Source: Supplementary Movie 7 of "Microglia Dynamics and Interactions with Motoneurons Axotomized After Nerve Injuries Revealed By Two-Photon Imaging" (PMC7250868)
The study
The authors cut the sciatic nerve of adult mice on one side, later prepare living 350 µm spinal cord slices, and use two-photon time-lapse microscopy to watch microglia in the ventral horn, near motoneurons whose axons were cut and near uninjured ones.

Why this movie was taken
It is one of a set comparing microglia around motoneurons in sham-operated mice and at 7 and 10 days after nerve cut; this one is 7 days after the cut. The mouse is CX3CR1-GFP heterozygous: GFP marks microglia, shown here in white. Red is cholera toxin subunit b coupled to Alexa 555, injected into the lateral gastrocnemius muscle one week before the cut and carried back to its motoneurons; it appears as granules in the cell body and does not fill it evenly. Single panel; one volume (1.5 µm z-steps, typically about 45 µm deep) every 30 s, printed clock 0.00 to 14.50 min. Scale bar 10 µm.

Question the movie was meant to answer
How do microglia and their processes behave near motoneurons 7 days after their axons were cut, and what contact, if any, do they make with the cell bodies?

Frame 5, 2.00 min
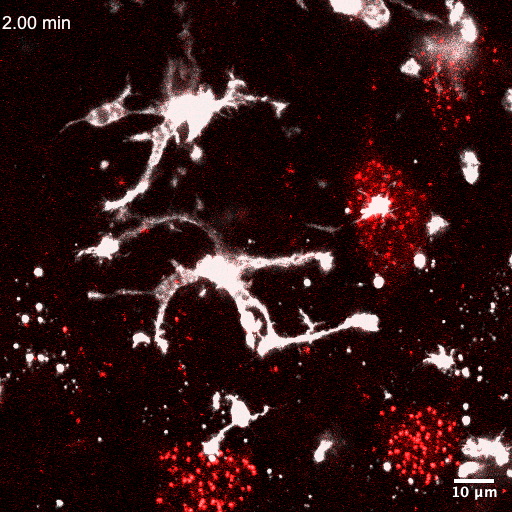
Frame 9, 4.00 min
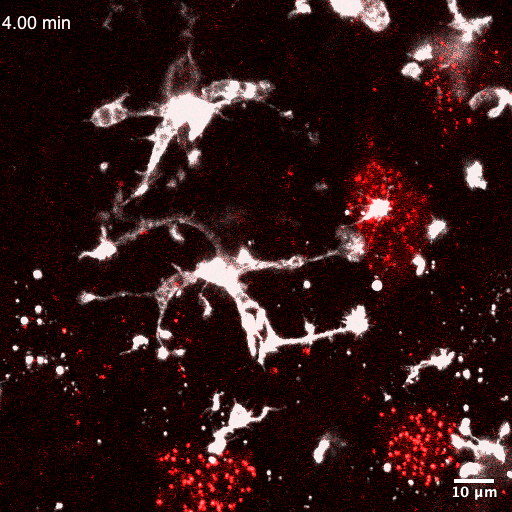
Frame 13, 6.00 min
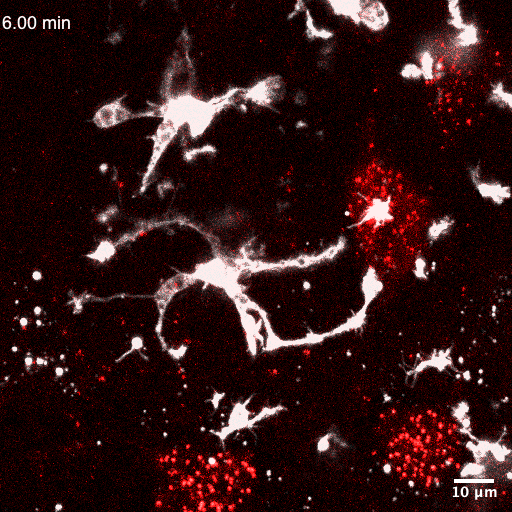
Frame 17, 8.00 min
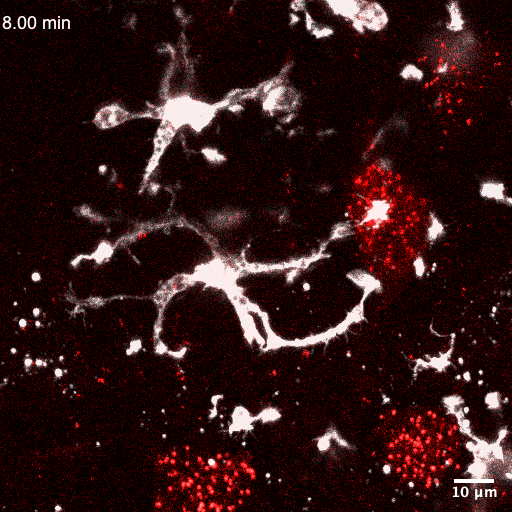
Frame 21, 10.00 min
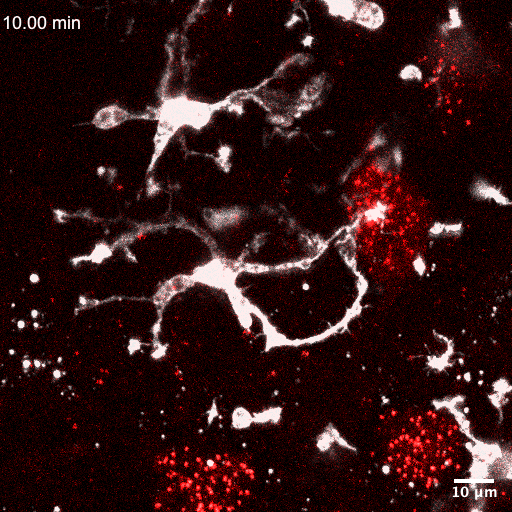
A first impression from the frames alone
Sister arms alternate in a see-saw through most of the movie. Seen: while the upper arm advances and opens its veil (about 2.5-4 min), the lower arm shortens. While the lower arm turns and advances (4.5-6 min), the upper tip pulls back. While the upper arm grows its side branch (7-8 min), the lower one stops and flattens. The lower then climbs while the upper first only condenses. After the brief meeting, the lower collapses while the upper straightens and thickens. Inference: the alternation suggests a limited shared pool of membrane, actin regulators or cytoplasmic pressure, so contact with a neuron may end because a sister arm draws on the pool and not because the neuron stops signalling. The notes raise competition only for the final meeting.

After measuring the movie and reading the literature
Two microglial arms: no lasting see-saw
Two arms of one immune cell in injured spinal cord oppose each other for one cycle of a few minutes, but over the movie their lengths move together about as often as they oppose, so a lasting see-saw or a shared pool is not supported by this single pair.

First what cannot be run and what went against me: the pool idea needs 3D volumes of all arms and an ablation, neither possible here; and before the arms meet (frames 5-19) their 5-frame length changes correlate at -0.83. That is short of significance (p 0.067; 0.24 once the choice of window is allowed for) and rests on about one cycle of one pair.

Seven days after nerve cut, one activated microglia sends two long arms to the same axotomized motoneuron. The first reader saw them alternate through most of the movie and inferred a limited shared pool. I corrected a drift of about 9 pixels and traced both arms in all 30 frames.

One turn of the see-saw is real. In frames 6-9 the upper arm gains 8.7 µm while the lower loses 1.9; in 10-13 the lower gains 10.5 while the upper loses 2.6. Then the pattern fails. Both shorten in 13-15 and both lengthen in 15-21, by 12.9 and 7.8 µm. After the meeting the lower withdraws 11 µm while the upper stays at 37-38 µm and does not thicken.

Over frames 5-30, 7 of 13 large one-minute moves are opposite, against 6.8 expected. Correlations are -0.10, -0.09 and +0.03 at one, three and five frames, all within chance, and no lag is unusual. The late part is positive (+0.69). Summed length rises from 71 to 93 µm; adding a third arm does not make it constant. A synthetic half-amplitude see-saw would have given -0.60, but weaker coupling could be missed.

Elsewhere, 0 of 3 movies measured show opposition: Movie 3's pair extends and retracts together, Movie 6's usable pair gives -0.21, and Movie 2's six pairs lie between -0.24 and +0.18. Some automatic tips there are rough. Movie 8's arms are stationary.

My reading, inferred, is that each arm runs its own cycle of extension, cup and retraction, once out of phase. Contact between the arms may have prompted the final withdrawal, a single event. No mechanism was tested.

Figure 5b shows these same two cups at 4 and 9 min, and the paper says a process retracts when its cup disappears. It finds extension and retraction less well matched in activated microglia. The nearest known result is one-branch-at-a-time engulfment in zebrafish microglia; protrusion rivalry is also known in dendritic cells and modelled in neurites. Nothing is left as established and new. Limits: one pair, 2D, clipped signal, hand-placed tips.

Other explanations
1. Limited shared pool (first reader). Needs: negative correlation beyond chance over the series (came out against); conserved total (against for two and three arms, 2D only); 3D volume of all arms and ablation of one arm (cannot be run here). For: f6-13, the f5-19 value of -0.83, and the thin mid-left arm shortening from 25 to 20 µm while both others lengthen in f15-21, though over f5-30 that arm does not oppose their sum (r -0.03). Against: U +12.9 and L +7.8 µm together in f15-21; the lower's final 11 µm loss buys the upper nothing net. About 8%.
2. Contact between the arms, or cup completion, triggers the lower arm's final withdrawal: fits the ending, one event only, untested. About 15% as an added cause.
3. Shared external drive from the motoneuron: fits joint lengthening and the level correlation of +0.55, but two trends alone give that. About 15%, not exclusive.
4. Depth drift or projection: lateral drift corrected; some change in depth is likely (the star on the neuron fades from f21). It cannot be excluded as a contributor to apparent length in 2D, but shafts stay continuously traceable. About 5% as the main cause.
5. Centrosome or microtubule choice of one arm: no label, untestable; both arms advancing together gives no sign of it.

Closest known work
Nearest: PMC9674339 (opened): zebrafish microglia engulf one neuron at a time, one branch selected by centrosome movement. Same: branches of one microglia limited by a cell-wide component. Differs: concerns engulfment success, not arm length. 
PMC7265309 (opened): dendritic cells keep one protrusion and retract the loser through microtubules and Lfc; questions whether membrane tension equilibrates across ramified cells.
PMC3911915 (opened): model of neurite branches competing for tubulin, one growing as its neighbour withdraws.
PMC4900667 (abstract only): protrusion raises membrane tension and limits other fronts in neutrophils.
PMC12993954 (opened, passages only): Arp2/3 in microglial surveillance; no arm-to-arm coupling test in the passages found.
PMC7250868 (source, opened): whole-cell balance of extension and retraction.
Left as new: nothing established; only an untested possibility of brief coupling during one cycle.

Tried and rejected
A check's correlations (including 5-frame r -0.56, p 0.0) are void: the lower path jumped to the upper arm in f20-23; lags were recomputed on corrected traces. Automatic tracing of six comparison arms in the main movie failed (jumping tips), so there is no automatic cross-cell null. Hand-read comparators at 1-min sampling: U-L +0.07, other pairs -0.49 to +0.31, same-cell and cross-cell alike. A check's early-segment comparison (other lower-arm segments give -0.87 to +0.95) is supporting only. Intensity is weak evidence because GFP is clipped. The tip error of 0.75 µm used in the jitter test (1-step r -0.29 to +0.12) was assumed, not measured.

